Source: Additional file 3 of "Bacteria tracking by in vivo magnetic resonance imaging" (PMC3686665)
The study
The authors attach iron oxide nanoparticles to the surface of bacteria so that the bacteria can be followed by MRI in mouse infection models, and test in culture whether the label alters the bacteria or the way host cells respond to them.

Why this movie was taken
It is one of the culture tests of labelled bacteria with host immune cells. Mouse macrophages, differentiated in vitro from bone marrow, were left to adhere to fibronectin-coated chamber slides for at least 12 h; live iron-labelled Staphylococcus aureus (strain 6850 in the related figure) were then added at 50 bacteria per macrophage. Single panel, inverted fluorescence microscope, 40x objective. Grey is a transmitted-light image showing cells and bacteria in relief. Red is taken to be the rhodamine on the iron particles, so it marks the label, not the whole bacterium; the macrophages carry no fluorescent marker. The printed clock (h:min:s) runs from 0 to about 1 h 43 min. Scale bar 10 µm.

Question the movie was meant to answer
How do macrophages and iron-labelled bacteria behave when kept together, and where is the red label over time?

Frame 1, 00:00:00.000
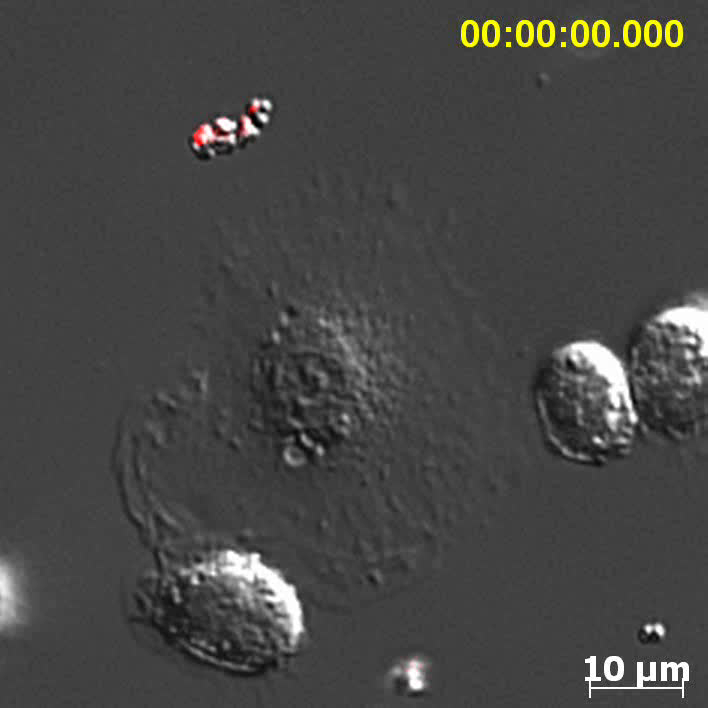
Bone-marrow-derived macrophages are professional phagocytes. They grip fibronectin through integrins, probe their surroundings with actin-driven lamellae and ruffles, and engulf bacteria that their surface receptors bind, enclosing them in phagosomes that normally acidify and fuse with lysosomes. *S. aureus* grows in clusters, so a macrophage may have to take in a whole clump, and in other studies some bacteria survive inside. The experiment asks whether bacteria carrying iron particles are still caught and where the label then goes.

At the start, the central macrophage is adherent and extremely spread, about 40 µm across, with a thin lamella around a thicker, granular centre that probably holds the nucleus and most organelles. Clear, round vesicles beside this centre may be macropinosomes or other vacuoles. Curved folds along one margin, next to a rounder neighbour, suggest active ruffling, though a single frame cannot show movement. The other macrophages are rounded and thicker, so less spread.

A labelled cluster about 9 µm long lies just beyond the spread cell's visible margin, apparently still extracellular. Its label is patchy, and a small pair of particles elsewhere, probably cocci, shows none, so absence of label need not mean absence of bacteria. No label is evident inside any macrophage in focus.

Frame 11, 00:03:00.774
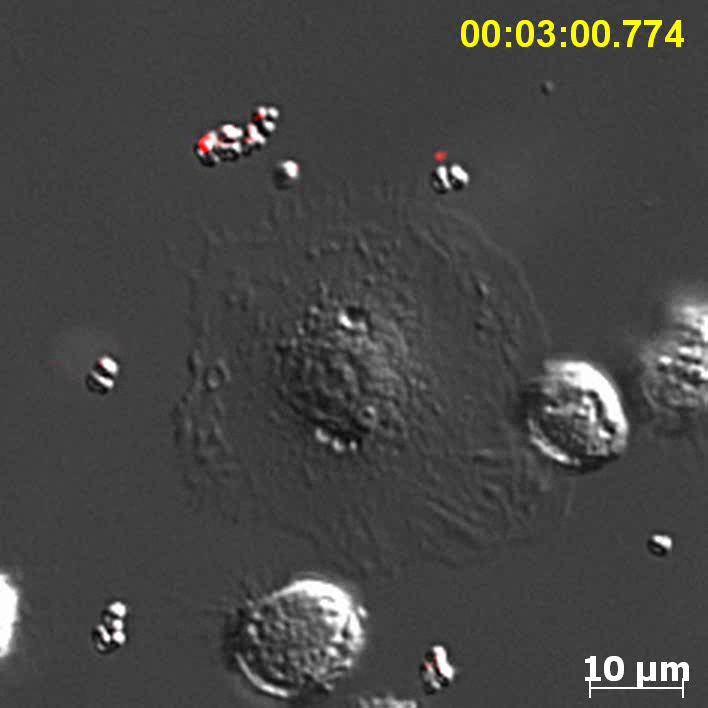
The spread macrophage is shifting its coverage rather than taking up bacteria. Its ruffles, now confirmed as active, fold up and change shape within a minute, as expected from rapid actin assembly and disassembly. The ruffled margin then withdraws about 5 µm, while the opposite lamella reaches its rounded neighbour. A small ring among the remaining folds may be a ruffle closing into a macropinosome, though a fold could look the same.

The neighbour below moves several micrometres away and rounds up, with fine processes on its trailing side that could be retraction fibres or filopodia.

More small bacterial groups have come into focus, probably by settling. One touched or nearly touched the ruffled margin at about 1 min, yet was left outside as the margin withdrew, so proximity alone did not secure capture. The large labelled cluster remains extracellular, and no label is evident inside the spread macrophage. Label on the newcomers is weak or absent; one spot lies beside its pair, perhaps detached or displaced by movement between exposures.

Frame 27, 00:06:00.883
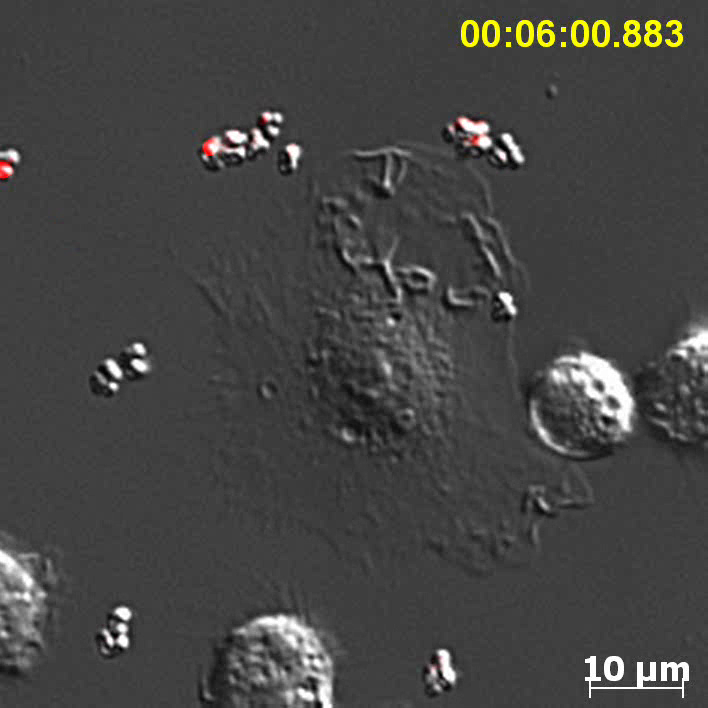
The spread macrophage is polarising. It pulls back from the side it withdrew from earlier, leaving thin radial strands that are probably retraction fibres, and its granular centre shifts about 3 µm away from that side.

One new lamella pushes out near the neighbour below with a smooth edge at 4 min, then crumples into ruffles and shrinks. Another, from about 5 min, advances roughly 4 µm into the gap between two labelled clusters. By 6 min tall folds on its upper surface form an incomplete ring, resembling a circular dorsal ruffle. In other cells, Rac- and Arp2/3-driven actin branching builds these folds, which can close into macropinosomes. Sensing of bacteria may steer this growth, but random exploration could look the same.

The small ring from the withdrawing margin persists and travels about 5 µm inward, supporting its being a macropinosome.

An unlabelled bacterial pair has stayed at the lamella's edge since 5 min, now beside a ruffle: probable attachment, not demonstrated uptake. The labelled clusters still appear extracellular. The earlier stray spot may have belonged to a clump settling there.

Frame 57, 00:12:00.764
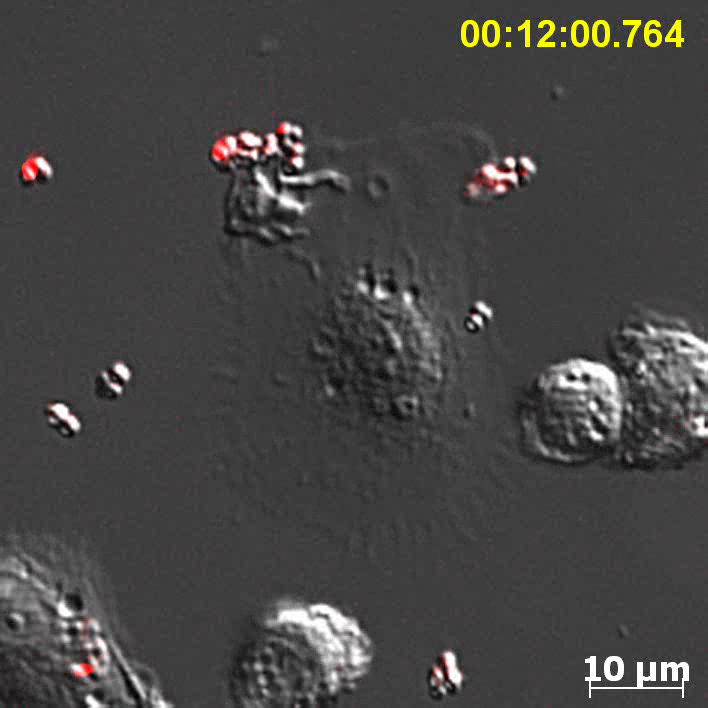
The macrophages now make firm contact with labelled bacteria, and one has probably engulfed some. The lower-left macrophage spreads and reaches an unlabelled group and a labelled one at about 8 min; by 9 min label sits at its margin, and by 10–12 min inside its outline among granules and vacuoles. Phagocytosis followed by inward transport fits best, though bacteria lying on top of the cell could look similar.

In the spread macrophage, the circular ruffle contracts toward the cell centre by 8 min, and a row of clear, round vesicles appears there. This supports ruffle closure into macropinosomes.

Its leading lamella advances to touch both labelled clusters by about 10 min. The right-hand cluster then compacts, turns and shifts about 4 µm toward the cell, probably pulled through receptor-linked actin flow. Beside the other, tall ruffles gather by 12 min, perhaps starting a phagocytic cup. Neither is clearly enclosed. The unlabelled cocci move inward with the retreating side margin, strengthening the case for attachment, but still without demonstrated uptake.

Between 11 and 12 min label brightens roughly two- to fourfold at once on separate clusters, including one no cell touches, and the background rises with it. Detection probably improved; the bacteria need not have gained label. Cocci that looked unlabelled earlier may therefore carry a little.

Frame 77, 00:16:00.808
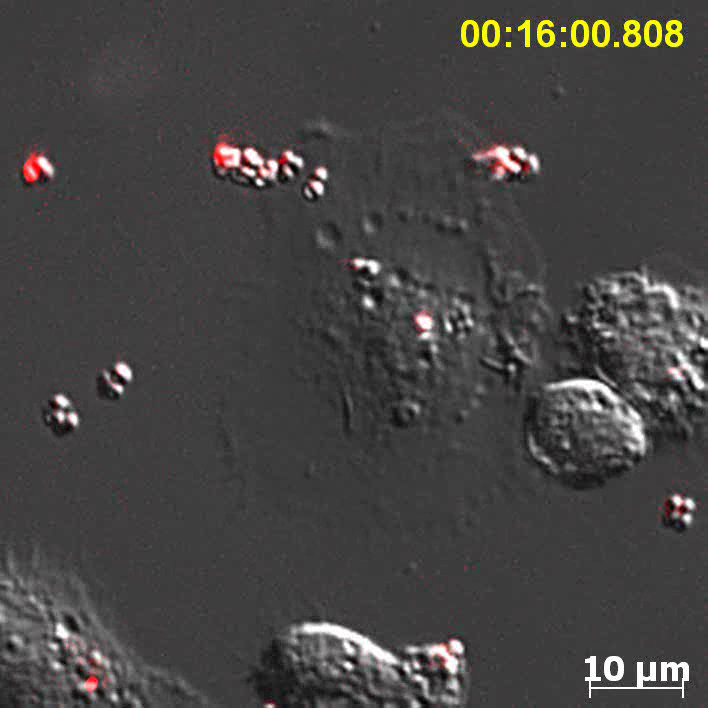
The spread macrophage has probably engulfed its first bacteria, the nearly unlabelled cocci it had been carrying. Dorsal folds rise around its granular centre by 14 min and reach them; by 16 min they lie about 1 µm farther inward and look fainter among the granules, as expected for bacteria surrounded by cytoplasm.

The label now over this centre is less certain. It is a faint blur at 14 min and sharp at 15 min, so these bacteria probably settled onto the cell from above. A second labelled pair appears near the edge of the centre only at 16 min, and may also have just landed.

The ruffles beside the left-hand cluster were not a lasting phagocytic cup: they collapse by 13 min, leaving round vesicles, probably macropinosomes. A few cocci are then drawn from that cluster onto the lamella while the brightly labelled part stays behind. They carry only faint label, so label alone would under-report this capture.

The neighbour below extends a thick process to a labelled cluster, which sits at its tip by 16 min, perhaps partly enclosed. In the lower-left macrophage, label stays among the granules as the cell reshapes, supporting uptake.

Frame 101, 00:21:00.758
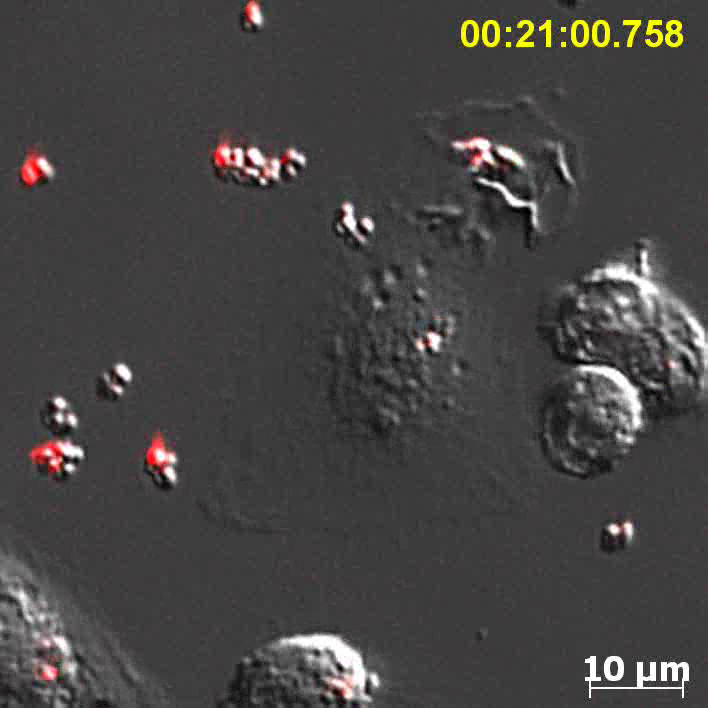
The macrophages are now drawing captured bacteria inward, with different bacteria at different stages. The neighbour below pulls its thick process back into its body, and the label at its tip travels about 11 µm to lie among the granules by 20–21 min. This is the clearest sign yet that it has engulfed this cluster.

The spread macrophage is working on the right-hand cluster but has not secured it. It raises tall folds beside it at 17 min, and the cluster swings about 4 µm inward by 18 min, then back out by 20 min as the lamella grows past it. By 21 min a tall fold stands along its inner side and the cluster has slid 2–3 µm sideways. The cell is probably building a cup, but the cluster still looks exposed.

The faintly labelled cocci from the left-hand cluster ride about 6 µm inward, fastest in the first minute at nearly 2 µm, while free cocci stay put. A second pair lies beside them by 17 min, its origin unseen, and the two join by 20–21 min. Cell-driven transport, probably retrograde actin flow, fits better than drift; on fibroblast lamellipodia such flow carries attached beads at about 3 µm/min (PMC5299216). The cocci judged engulfed earlier become hard to tell from nearby vesicles, which is compatible with uptake. Label over the cell centre weakens as the background label signal falls too, so its depth remains uncertain.

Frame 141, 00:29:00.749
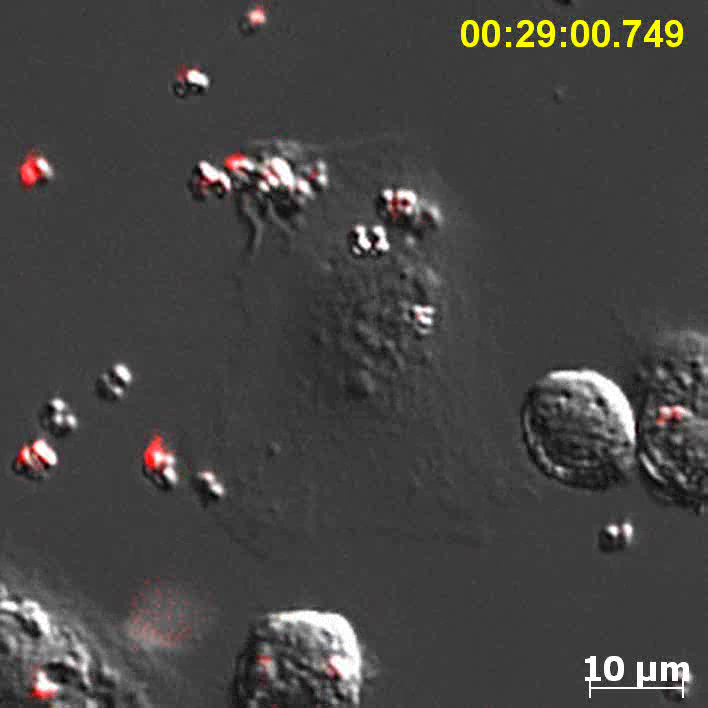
The spread macrophage is carrying its largest catch inward and has turned to the next. Its folds crumple around the right-hand cluster by 22 min and collapse by 25 min. The cluster compacts and travels about 10 µm over the whole interval, some 6 µm of it after the folds collapse, to the edge of the granular centre, well behind the lamella margin. A phagocytic cup may have closed, but its cocci are still crisp, so surface transport remains possible.

From 25–26 min the cell spreads a lamella toward the left-hand cluster; ruffles reach it at 27 min and bunch around it by 29 min, a renewed engulfment attempt. A labelled group appears at the cluster's outer end at 29 min, where nothing lay a minute before, so it has probably just settled.

In the neighbour below, label appears at the upper margin at 27 min, then lies about 5 µm inside its outline, probably a second uptake. The granular neighbour slides around its rounded partner, with clearer label among its granules, though its capture was not seen.

Over the spread cell's centre, cocci remain while their label almost vanishes. Free cocci also lose their faint label by 24 min and the background falls, so weaker detection or bleaching fits better than label processing by the cell.

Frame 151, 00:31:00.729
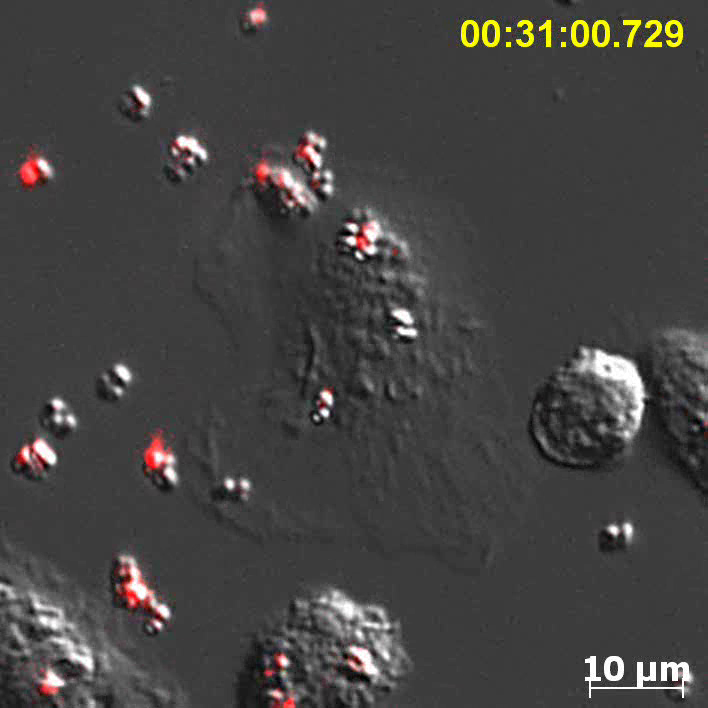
The spread macrophage is now gathering several catches at once. Its ruffles tighten around the core of the left-hand cluster, which compacts and moves 2–3 µm inward. Two labelled groups flank this core: one, first seen at 29 min, moves about 3 µm outward, and the other, with a few of the cluster's cocci, stays exposed beside it. The label in this area roughly doubles between 28 and 30 min, so newly settled bacteria explain these groups better than a break-up of the cluster. The right-hand cluster travels about 5 µm to meet the unlabelled cocci at the edge of the granular centre, suggesting a shared inward route. Their sharp outlines still leave enclosure unproven.

The cell also spreads about 5 µm along its cluster-side flank. Farther along, its lamella passes beneath or around an unlabelled pair, which then moves inward by almost 3 µm, so it has probably attached. A labelled pair settles over the lamella, blurred at 30 min and sharp at 31, so its arrival is not uptake.

The neighbour below respreads with a ruffled surface while keeping several labelled spots within its outline. The granular neighbour's label travels with it as it moves away, supporting association; its rounded partner elongates briefly, then rounds up, without visible label.

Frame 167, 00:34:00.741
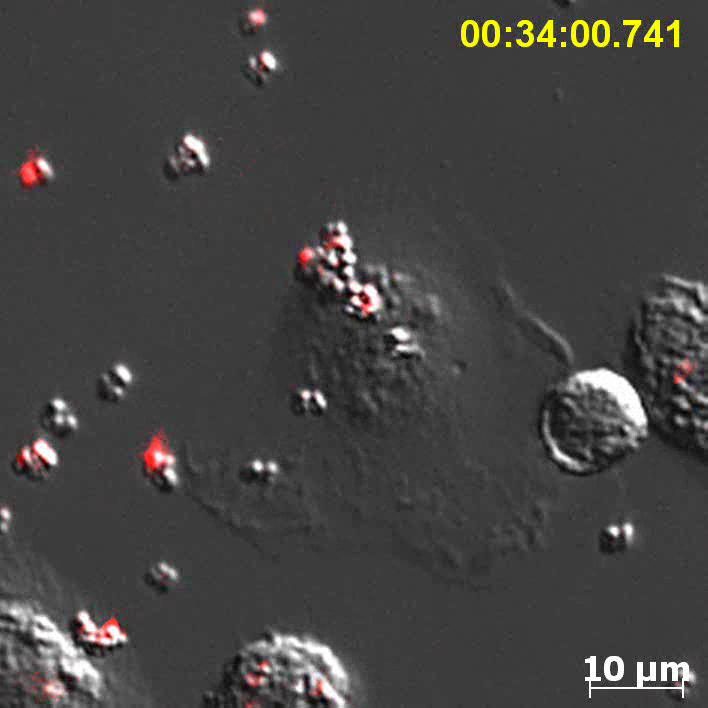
The spread macrophage is repolarising away from its catches, which trail inward at what has become its rear. Its cluster-side lamella withdraws, while the opposite lamella ruffles at 32–33 min and reaches the rounded neighbour; by 34 min a long fold runs to it. Rear contraction and retrograde actin flow probably act together: the left-hand cluster travels about 9 µm, farther than the granular centre, and meets the right-hand cluster by 33 min. The labelled group that stood exposed beside its core joins it and is carried along, whereas the outlying group stays behind on free ground, so the cell never secured that one. Cocci stay crisp, so enclosure remains unproven.

The attached unlabelled pair on the lamella moves another 3–4 µm inward. The recently settled pair turns and shows almost no label by 34 min; rotation, bleaching or label loss could explain this.

The lower-left macrophage probably reels in a labelled cluster, which moves almost 5 µm and now lies against its thick body. The lower and granular neighbours move with their label, supporting association. One apparently free group drifts irregularly, so movement alone does not prove capture.

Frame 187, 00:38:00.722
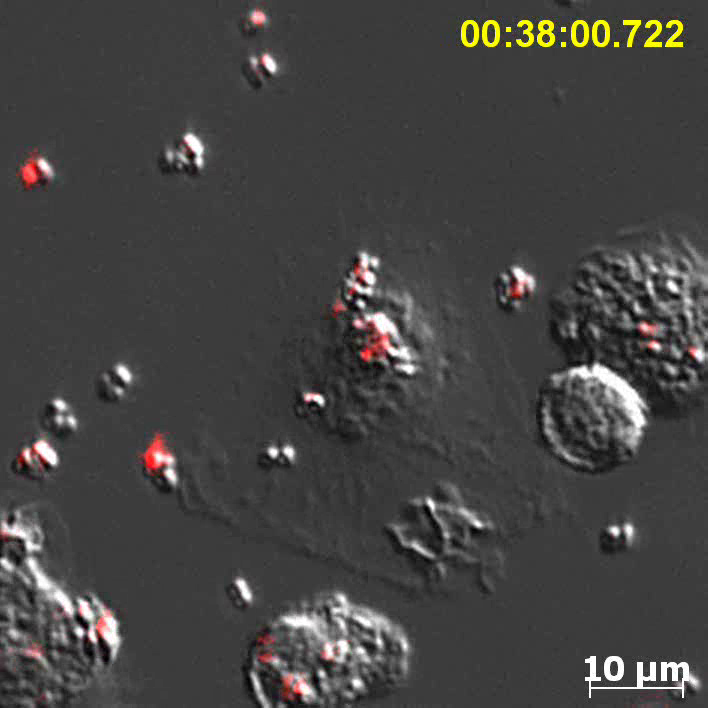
The spread macrophage keeps drawing its catches toward its granular centre while its opposite side ruffles without bacteria in view. The two joined clusters travel about 5 µm and line up, and the leading one packs against the unlabelled cocci. Its cocci look less crisp at 38 min, as partial enclosure would produce, though overlap with granules could look similar.

The fold reaching the rounded neighbour is gone by 35 min. New ruffles bunch at the front by 37 min, then form a 10 µm folded network farther inward, probably from Rac-driven actin. This fits macropinocytosis or exploration rather than capture.

A pair beside the centre shows label again, so rotation or focus can hide label without its loss.

The lower-left macrophage's body advances around the labelled cluster it had drawn close, which now moves less than 1 µm: probable engulfment, completed by growth of the cell over the bacteria. The lower and granular neighbours spread with their label inside their outlines. A labelled cluster beside the granular neighbour, first seen at 37 min, probably settled there.

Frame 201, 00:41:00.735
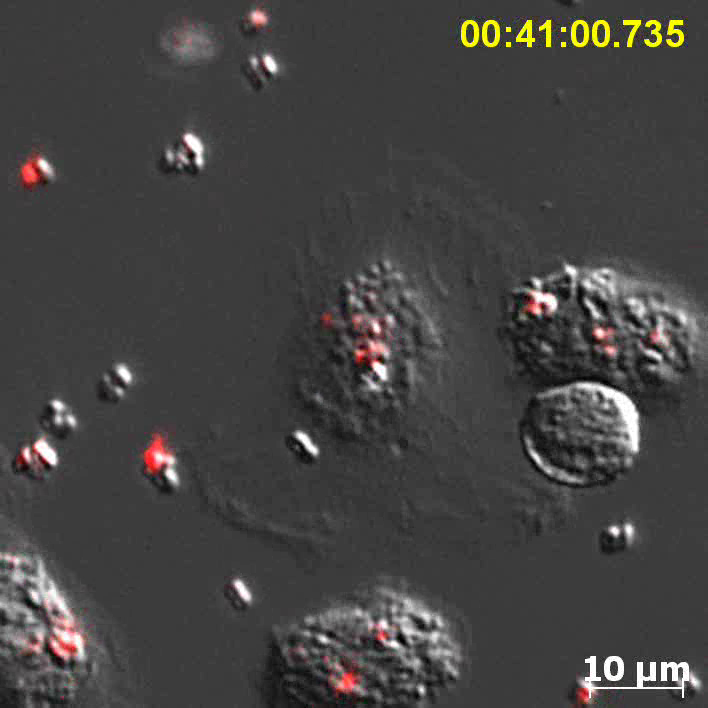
The granular neighbour now captures a labelled cluster in view, the clearest uptake sequence so far. It extends its body about 5 µm, meets the recently arrived cluster by 40 min, and by 41 min the label lies among its granules. The cluster shifts only about 3 µm, so the cell mostly grows around it, probably by actin-driven protrusion and cup closure within about two minutes.

The spread macrophage has probably enclosed much of its large catch. The cocci lose their crisp outlines between 40 and 41 min while label stays among the granules; free cocci remain sharp, so a focus change is unlikely. A few bright cocci may still be exposed. Folds or vesicles surround the labelled pair beside the centre at 39 min, and the pair is gone from there by 40 min, possibly engulfed. The unlabelled pair moves another 3 µm inward, still crisp. The front ruffles collapse by 39 min.

In the lower-left macrophage, label moves about 4 µm inward behind a smooth margin, strengthening the case for engulfment.

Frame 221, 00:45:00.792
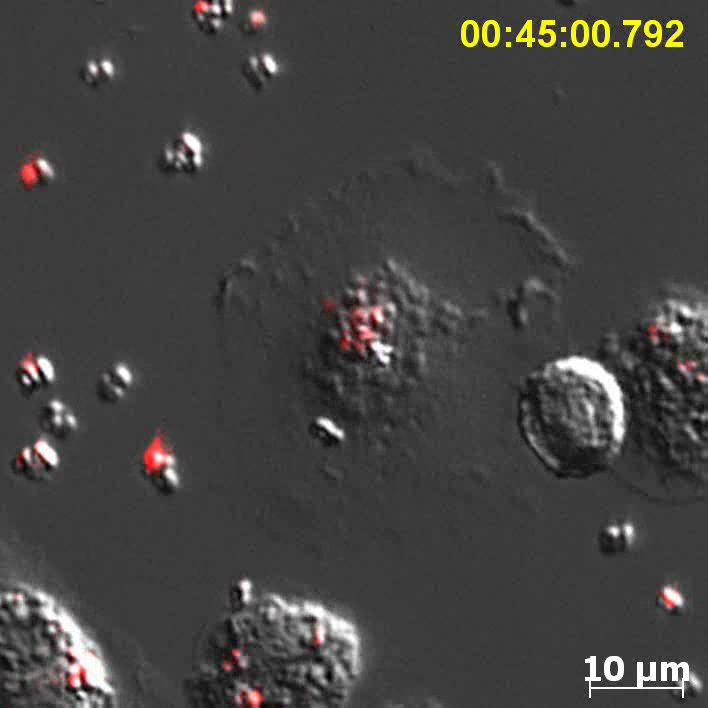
The granular macrophage crawls away with its new catch on board, which supports my reading of uptake. From 42 min its body slides behind the rounded partner, drawing in its tail after 44 min. The cluster's label travels about 13 µm with the cell's other labelled spots, although firm surface attachment could do the same.

The spread macrophage repolarises again. Its lower ruffled margin flattens by 43 min, while the opposite lamella fans out, and by 45 min folds line that margin and reach ground the granular neighbour vacated. Release from cell contact may permit this spreading. Its attached unlabelled pair rides another 3 µm inward and turns. A few crisp cocci persist beside the central label, so enclosure there is probably still incomplete.

The neighbour below moves about 10 µm with its label and meets an unlabelled pair by 45 min: contact, not uptake.

More bacteria settle, while one labelled group drifts about 14 µm with no visible cell attached. *S. aureus* is non-motile, so fluid flow is likely.

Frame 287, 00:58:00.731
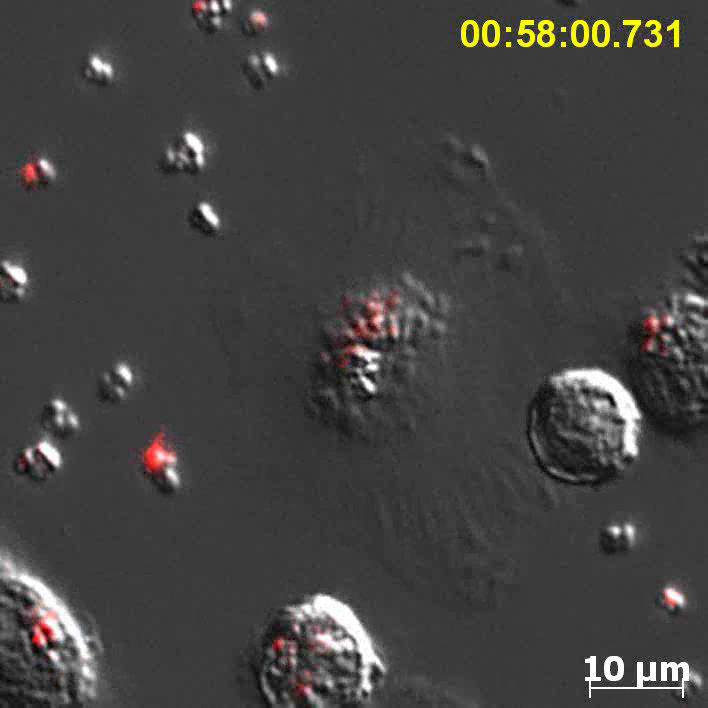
The spread macrophage keeps trying new ground while its catch stays central. From 49 min its lamella extends toward the neighbour below and develops radial ridges, probably actin bundles or tension folds anchored at adhesions. Ruffles bunch at the opposite margin by 56 min and mostly collapse by 58. Meanwhile the attached unlabelled pair travels another 6 µm, slower than before, and joins the crisp cocci beside the central label, perhaps because retrograde flow weakens near the cell body. Its enclosure remains unproven.

Another unlabelled pair touches or nearly touches it at 47 min, then drifts roughly 20 µm outward: a failed or loose encounter.

In the lower-left macrophage, label moves about 6 µm, but the cell's edge retreats the same way, so the label ends only 1–2 µm deeper. Reshaping explains most of this; phagosome transport may add a little. The neighbour below rounds, spreads a folded lobe and rounds again while retaining its label. The unlabelled pair it met disappears at 46–47 min as the margin ruffles over it, so it was taken up or displaced. Another pair lies at its margin from 51 to 54 min and is gone once the cell spreads over that place at 55 min, a possible uptake that label would miss. The granular neighbour's label gathers into one patch, perhaps phagosome clustering.

